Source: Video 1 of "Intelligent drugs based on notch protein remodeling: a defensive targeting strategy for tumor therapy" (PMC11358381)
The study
The authors give mesenchymal stem cells (MSCs) a synthetic Notch receptor and a response gene. The receptor has a Her2-binding affibody outside, the Notch core, and the transcription factor GAL4-VP64 inside. The response gene places endostatin, an anti-angiogenic protein, under GAL4/UAS control. The engineered cells are called iMSC Endostatin.

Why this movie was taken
It is live-cell imaging of iMSC Endostatin co-cultured with Her2 (+) tumor cells. It is a single panel, with green and red fluorescence over a grey transmitted-light image. Green is GFP in the tumor cells; labels mark the tumor cell masses and the iMSC Endostatin areas. Red is mCherry linked to the response gene, here apparently fused to endostatin so that it marks the protein itself; another version in the study co-expresses mCherry separately. The tumor line is not stated for this movie (probably Skov3, possibly BT474). Frame interval, total duration and scale are not given. Printed arrows and words are the authors' annotations.

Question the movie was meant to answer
Does the red signal change during co-culture and, if so, when and where relative to the green tumor cells?

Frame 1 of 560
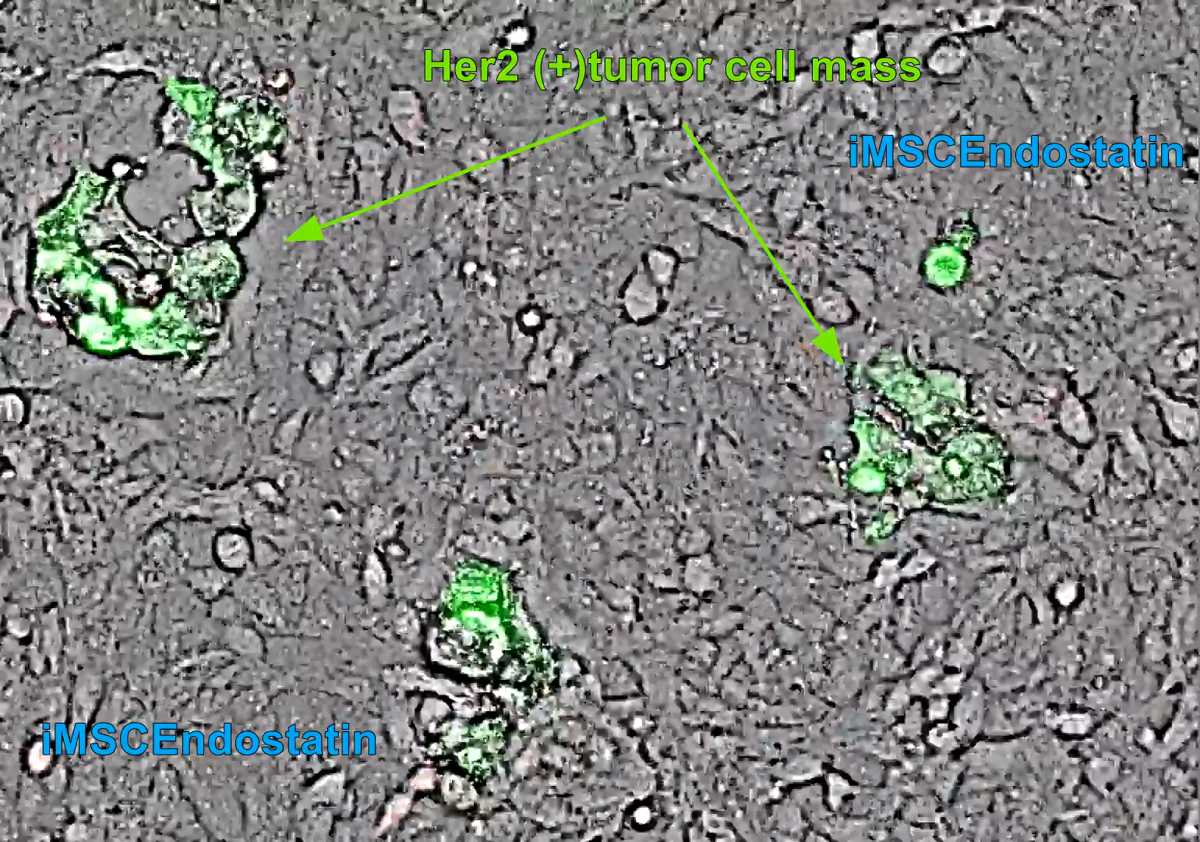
Two cell populations share this culture: Her2 (+) tumor cells, identified by GFP, sit as compact islands within a near-continuous carpet of spread, mostly spindle-shaped iMSC Endostatin cells. The stem cells carry a contact sensor. When the affibody grips Her2 on a neighbouring membrane, pulling between the two cells should expose the Notch core to cleavage, first by ADAM-type proteases and then by γ-secretase, as in other synthetic Notch systems. The freed GAL4-VP64 would enter the nucleus and switch on endostatin at UAS. Because Her2 is membrane-bound, the prediction is that mCherry rises first in stem cells touching tumor cells, after a delay for transcription, translation and fluorophore maturation. Endostatin is normally secreted, so a fusion protein could later also appear beyond the cells that made it.

At this point the response gene is largely silent. Most stem cells, including many bordering tumor islands, show no clear mCherry, although contact is already possible along those borders. The exception is weak signal in an elongated structure at the edge of the lowest island, possibly an early responder; leaky expression or autofluorescence could also explain it. Fainter specks elsewhere are near background. The tumor cells are cohesive, with one bright, rounded cell apart from the islands, perhaps dividing, loosely attached or dying.

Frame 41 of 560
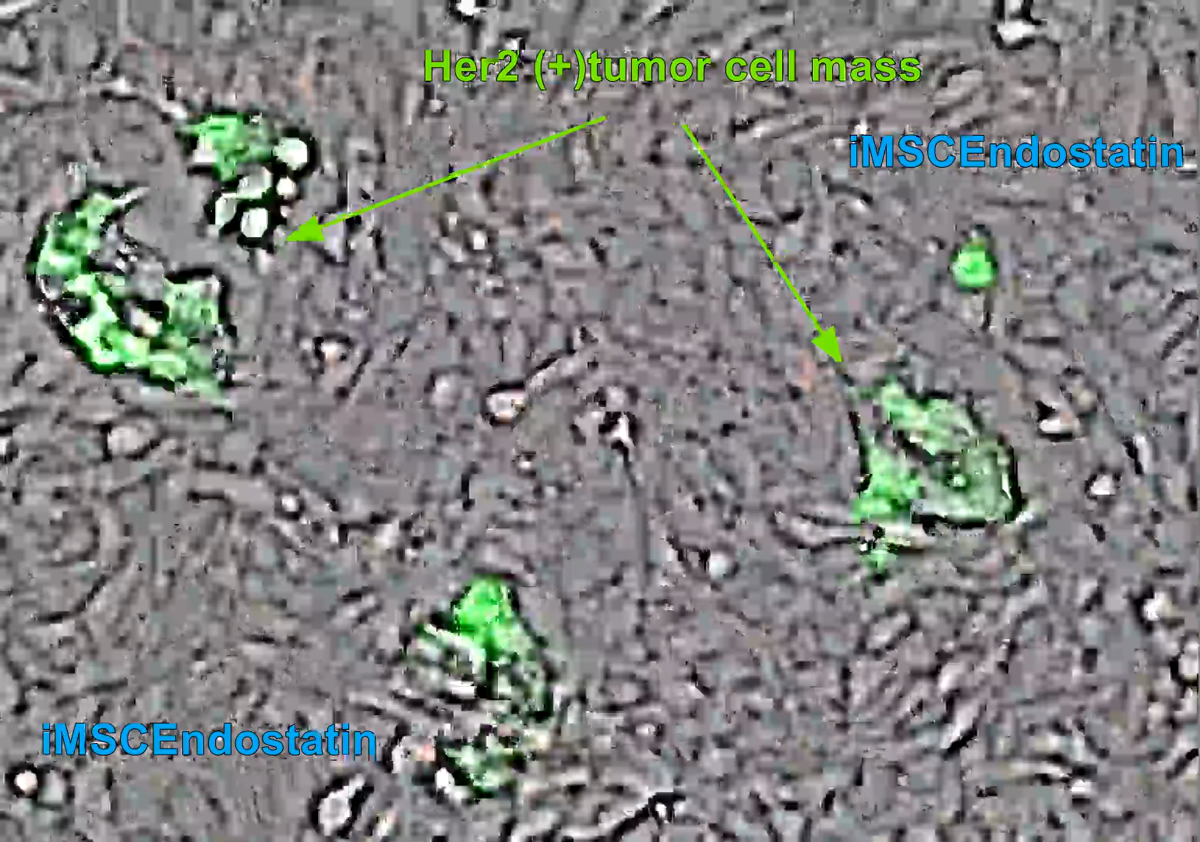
The stem cells' response gene still shows no convincing rise, while the tumor islands rearrange. mCherry stays at scattered, near-background levels, with only a faint haze in the stem-cell layer beside the right-hand island, too weak to call activation. The elongated structure at the lowest island's edge has lost most of its signal, which weakens my early-responder reading; a cell that rounded up or moved away, debris or autofluorescence fits as well. Silence despite continued contact would suit the expected lag of transcription, translation and mCherry maturation, but without a time scale this cannot be tested.

The ring-shaped tumor mass opens early: the cells bridging its two parts retract, leaving a crescent and a smaller cluster. Several weakly GFP-positive cells in that cluster then become round and refractile, so they have probably lost adhesion, through mitotic rounding, contractile pulling or early death. The crescent remains cohesive and GFP-positive, so this is local remodeling. With mCherry still low, endostatin is an unlikely cause.

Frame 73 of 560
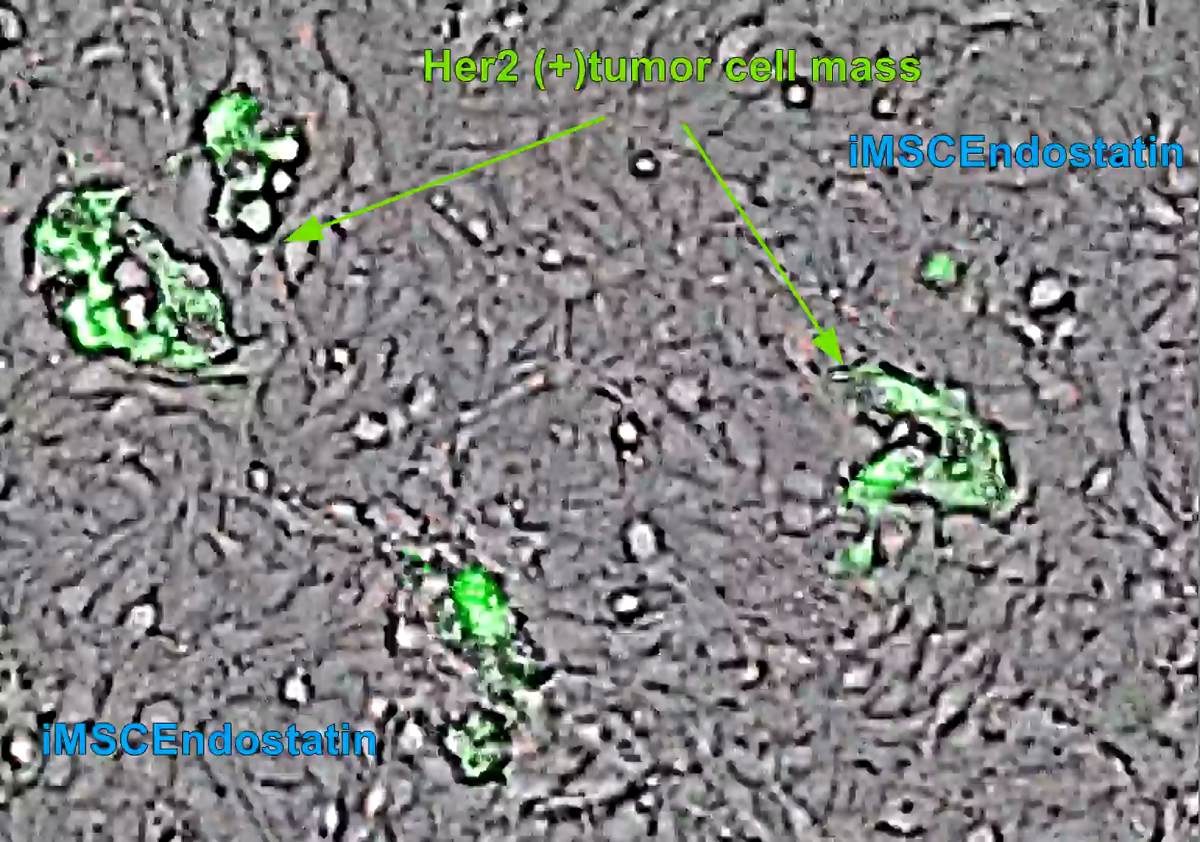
The tumor islands keep contracting and reshaping, while the stem cells' response gene gives at most a hint of activity. The crescent's upper tip extends a thin process toward the rounded cluster. By the end this link is lost or too faint to see, and the crescent has drawn into a compact oval around non-fluorescent, refractile cells. My earlier note made the split sound finished too soon. Cadherin-based cohesion and actomyosin tension probably pull the island inward, perhaps helped by stem cells crowding its edges. The right-hand island now opens on the side facing the stem-cell layer, and the lowest narrows into two GFP-positive patches. The lone tumor cell dims, through flattening, a focus change or declining health.

Faint mCherry flecks lie near several tumor borders, including between crescent and cluster and beside the right-hand island. That placement would suit contact-triggered Notch cleavage, but similar flecks occur elsewhere, and a brief signal beside the crescent does not persist, so activation remains unproven.

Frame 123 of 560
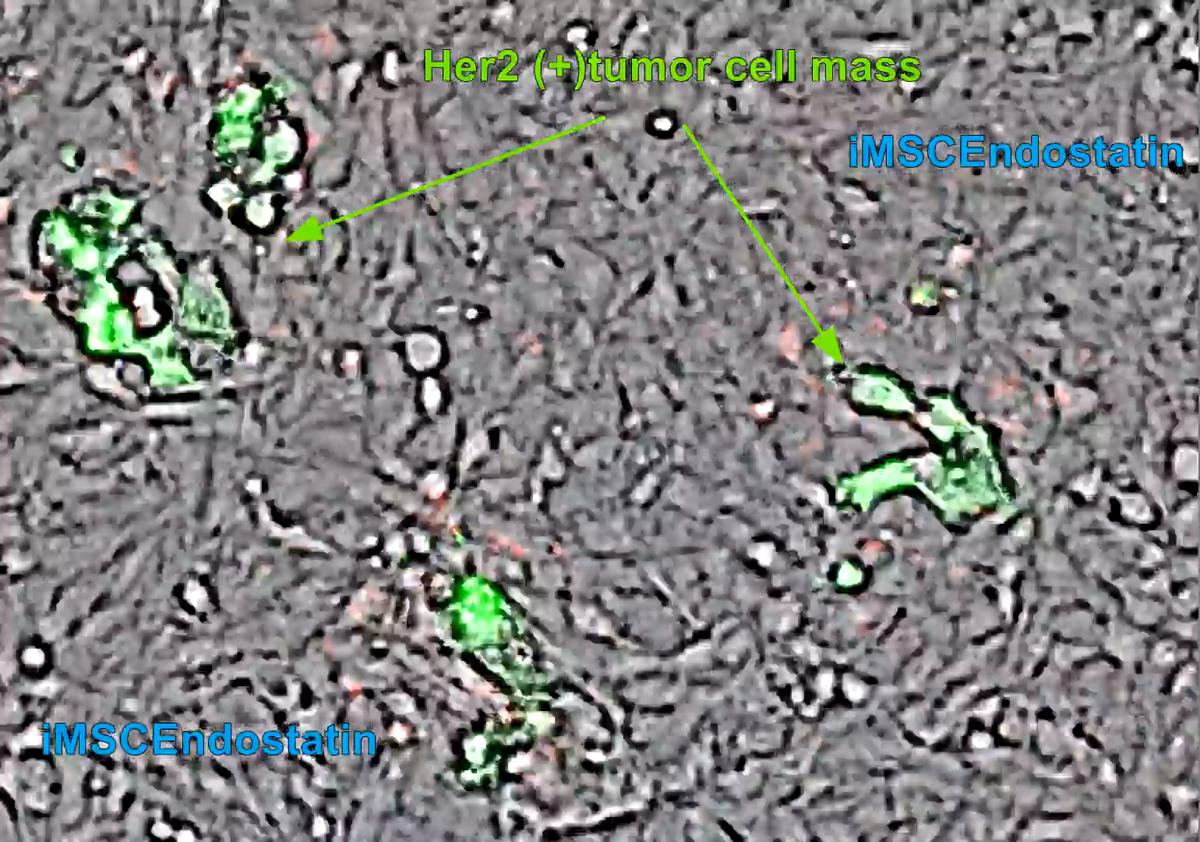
The stem cells' response gene now appears to be turning on near the tumor cells. From about the middle of the interval, mCherry recurs and strengthens beside both outer edges of the right-hand island, along the rim of the upper cluster, around the upper end of the lowest island and near the lone tumor cell. This persistence at several islands almost together makes contact-triggered Notch cleavage and GAL4-VP64 activity more likely than at my last note. The patchy, granular signal would suit an endostatin fusion in secretory compartments, though lysosomal accumulation or autofluorescence could look similar. Responses are uneven: stem cells around the left-hand oval show only sparse mCherry despite similar proximity, perhaps because receptor levels, Her2 access or pulling force differ.

The right-hand island draws into two smooth arms joined at one end, and a GFP-positive cell beneath it loses its tether and rounds up. A thin process from the oval also leaves behind a small GFP-positive body. Retraction had begun before this rise, so contractility and weakened adhesion remain likelier causes than endostatin.

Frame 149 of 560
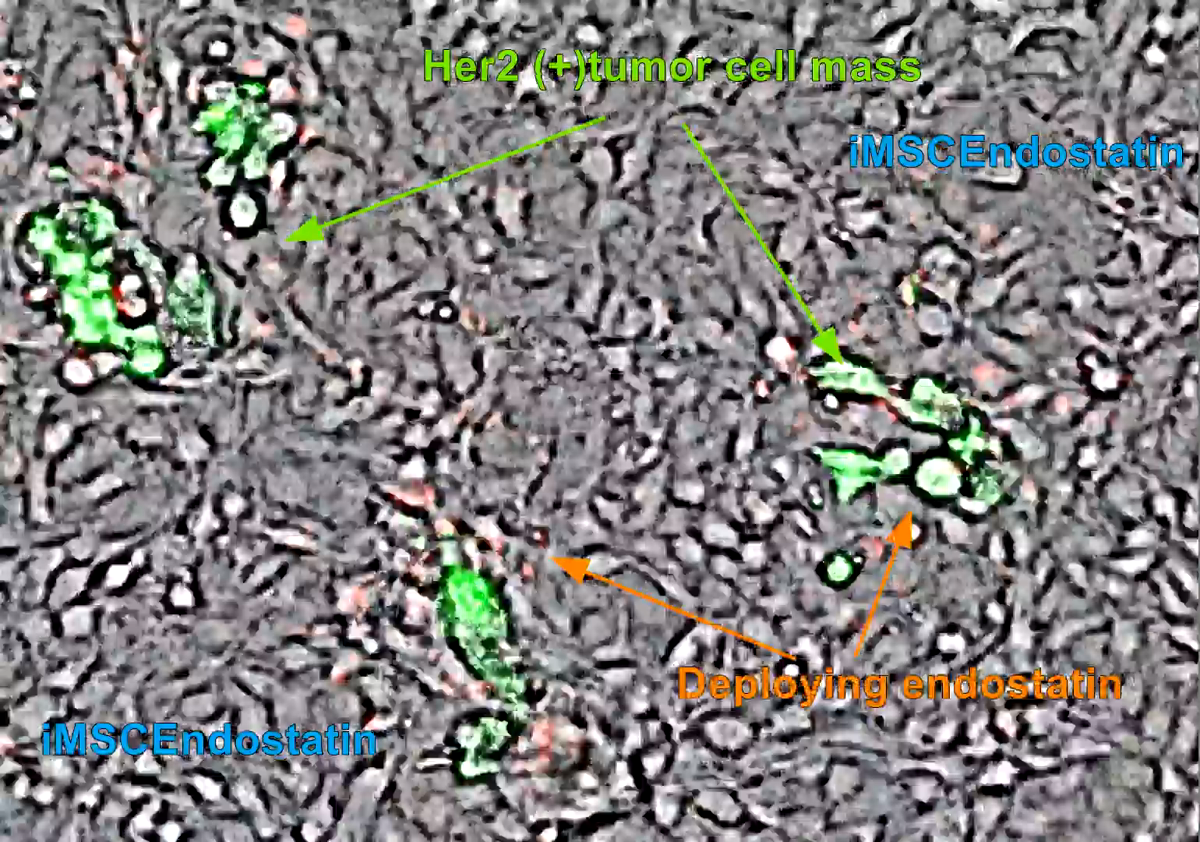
The stem cells' response gene keeps gaining: mCherry-positive area grows most around the lowest island and upper cluster, where it roughly doubles, and less beside the right-hand island. It persists along the right-hand island's outer edges, beside the detached rounded cell and around both ends of the lowest island, and it lines the narrow neck in the right-hand island's upper arm, where a stem-cell process may be touching Her2. This patchiness near tumor supports contact-triggered expression. The authors now label it endostatin deployment, but mCherry cannot separate protein held inside cells from protein secreted, and signal is sparse under the right-hand arrow.

The right-hand island loses its smooth outline as its joined end breaks into distinct round, refractile cells. Stem cells across the whole layer, even far from tumor, also become rounder and more refractile over the same steps. That argues for a shared cause, such as a change in medium, temperature or focus, before a local endostatin effect or tumor injury; endostatin's best-known targets are in any case endothelial cells. Retained GFP argues against widespread membrane rupture. The lone tumor cell has lost most of its GFP, and mCherry overlaps what remains.

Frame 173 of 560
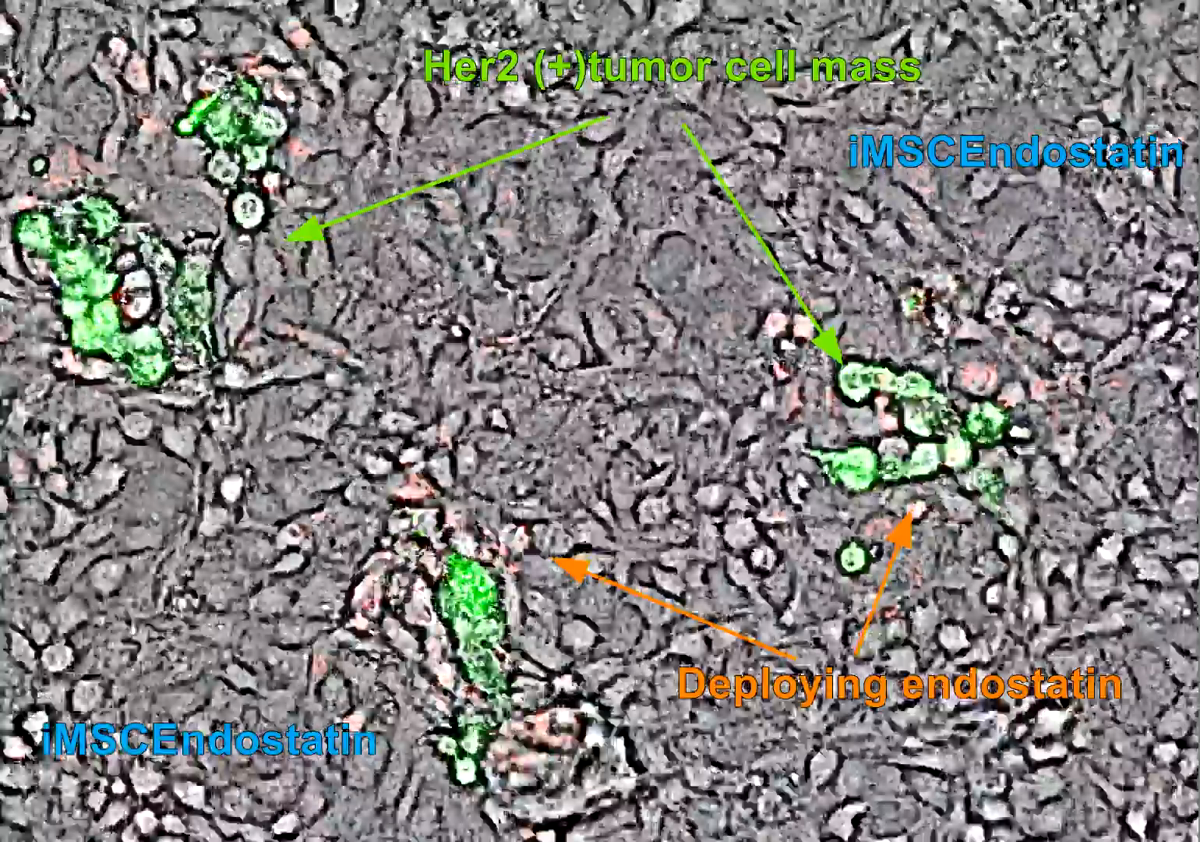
The stem cells' response gene remains active in the same places around the tumor, with no clear overall rise, which fits contact-dependent GAL4-VP64 activity. mCherry persists in round cells beside the right-hand island's upper arm, in its neck and outer edge, and in small spots beneath the lower arm. Around the lowest island it remains granular in cells crowding the upper end and in a large, vacuolated-looking cell or cluster at the lower tip. Its confinement to cell-like bodies suggests stored or trafficking fusion protein, possibly in stressed cells; secretion remains unproven.

The right-hand island's arms draw closer while its cells stay linked. The large refractile cell in the lower arm gives way to smaller, less swollen bodies, perhaps by division or respreading, and a neighbor flattens with weak GFP. My "breaks into" wording was too strong: rounding here seems partly reversible, which argues against wholesale death, though a sharper image hides the transition. The left-hand oval becomes knobbly as its cells round but stays GFP-positive.

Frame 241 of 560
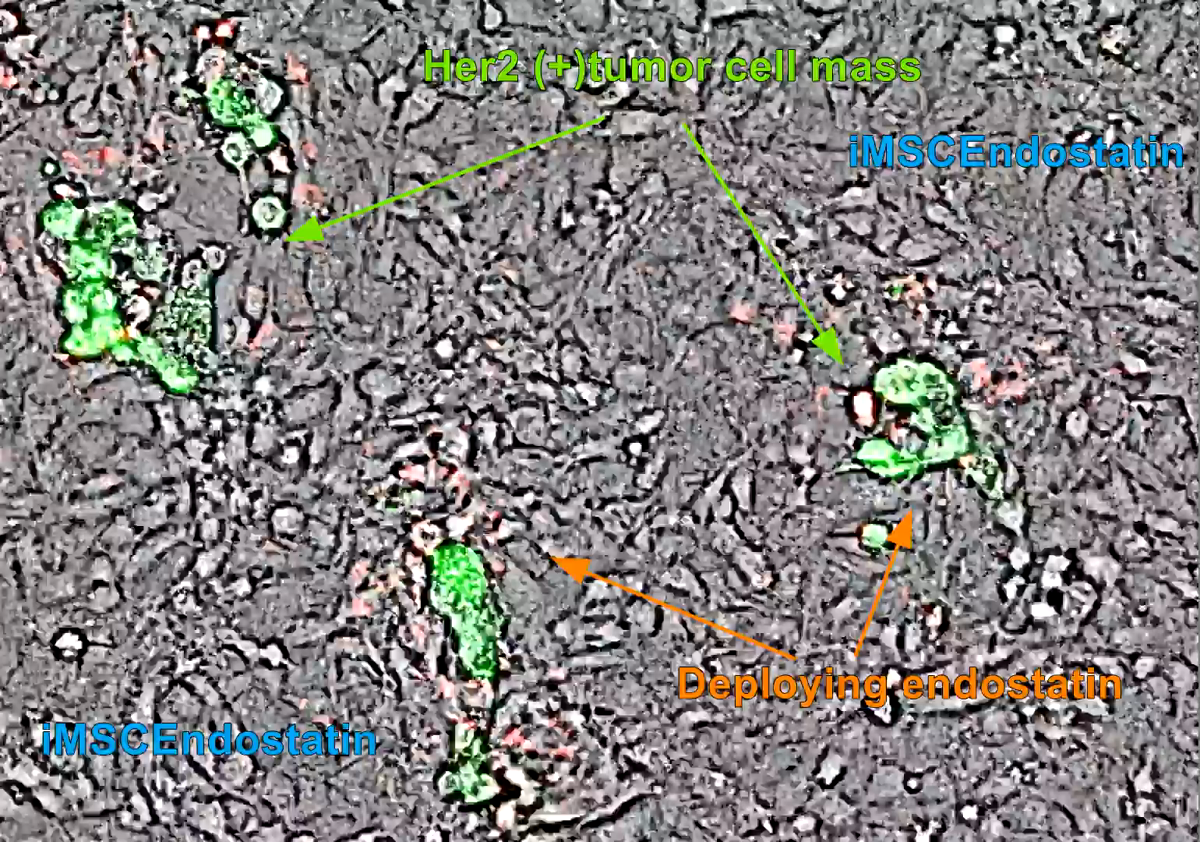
The stem cells' response gene stays active around every main island without a lasting gain. mCherry dips in mid-interval and then recovers near its earlier level, so the early response is patchy and may fluctuate as responding cells move in and out of contact. The upper cluster's rim keeps the signal it already had, while the left-hand oval's border remains sparse. A small mCherry focus persists on the oval's inner edge, where a refractile cell had pressed against tumor cells. It could be fusion protein at a contact, material taken up by a tumor cell, overlapping cells or debris.

The right-hand island's arms curl into a compact hook, probably through cohesion and actomyosin tension. Rounded, refractile mCherry-positive bodies become prominent in its pocket, and one ends at the mouth. These may be responding stem cells squeezed by the closing island, but rounding suggests stress, so autofluorescence remains possible. The round, weakly GFP-positive cell separates from the upper cluster, while the oval's weakly GFP-positive patch sends a thin process up to that cluster, a temporary tumor-to-tumor link. The lowest island thins at its neck, and the vacuolated structure at its tip breaks into smaller mCherry-positive bodies. Most tumor cells retain GFP, arguing against widespread killing.

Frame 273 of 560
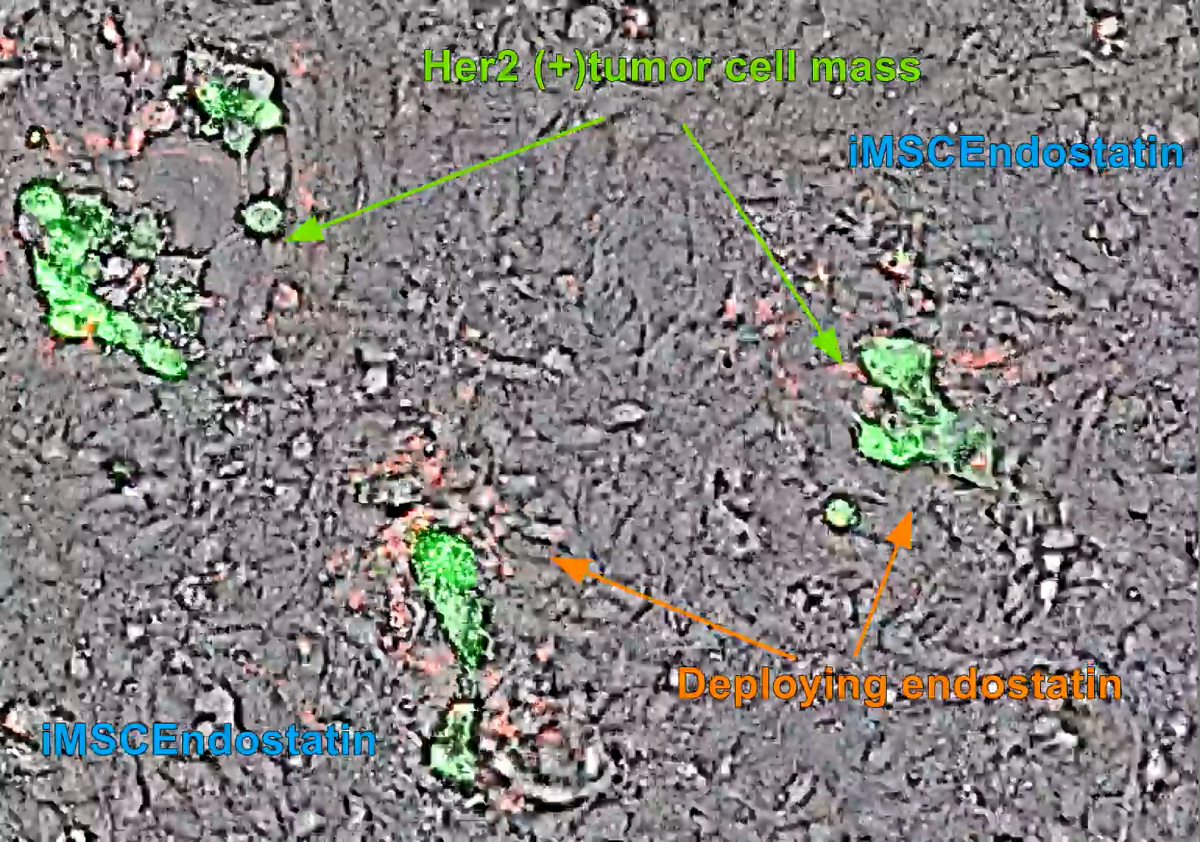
The stem cells' response strengthens around the lowest island, while the field as a whole stays mostly negative, as contact-gated GAL4-VP64 would predict. Granular mCherry lines that island's upper end and stem-cell-facing flank more continuously, and the signal around it grows to about one and a half times its earlier level, so new synthesis there fits better than redistribution. Other islands gain little, and the upper cluster's own rim loses signal. Farther stem cells remain negative, so any secreted endostatin is too dilute to see, or is not retained there.

The right-hand island draws its hook into a compact, two-lobed mass with a narrow notch, and its trailing cells draw in as a weakly GFP-positive sheet. The large mCherry-positive body at the mouth disappears early, by detachment, flattening or breakdown, so it was not a stable responder. A small mCherry focus now overlaps the sheet, where contact, uptake and overlap remain indistinguishable. At the left, the process linking the weakly GFP-positive patch to the upper cluster breaks early; a thin thread still ties the cluster to the round cell below it. Stem cells far from tumor look flatter and less refractile again, so the earlier field-wide rounding was reversible. Cohesion still dominates, with no clear tumor loss.

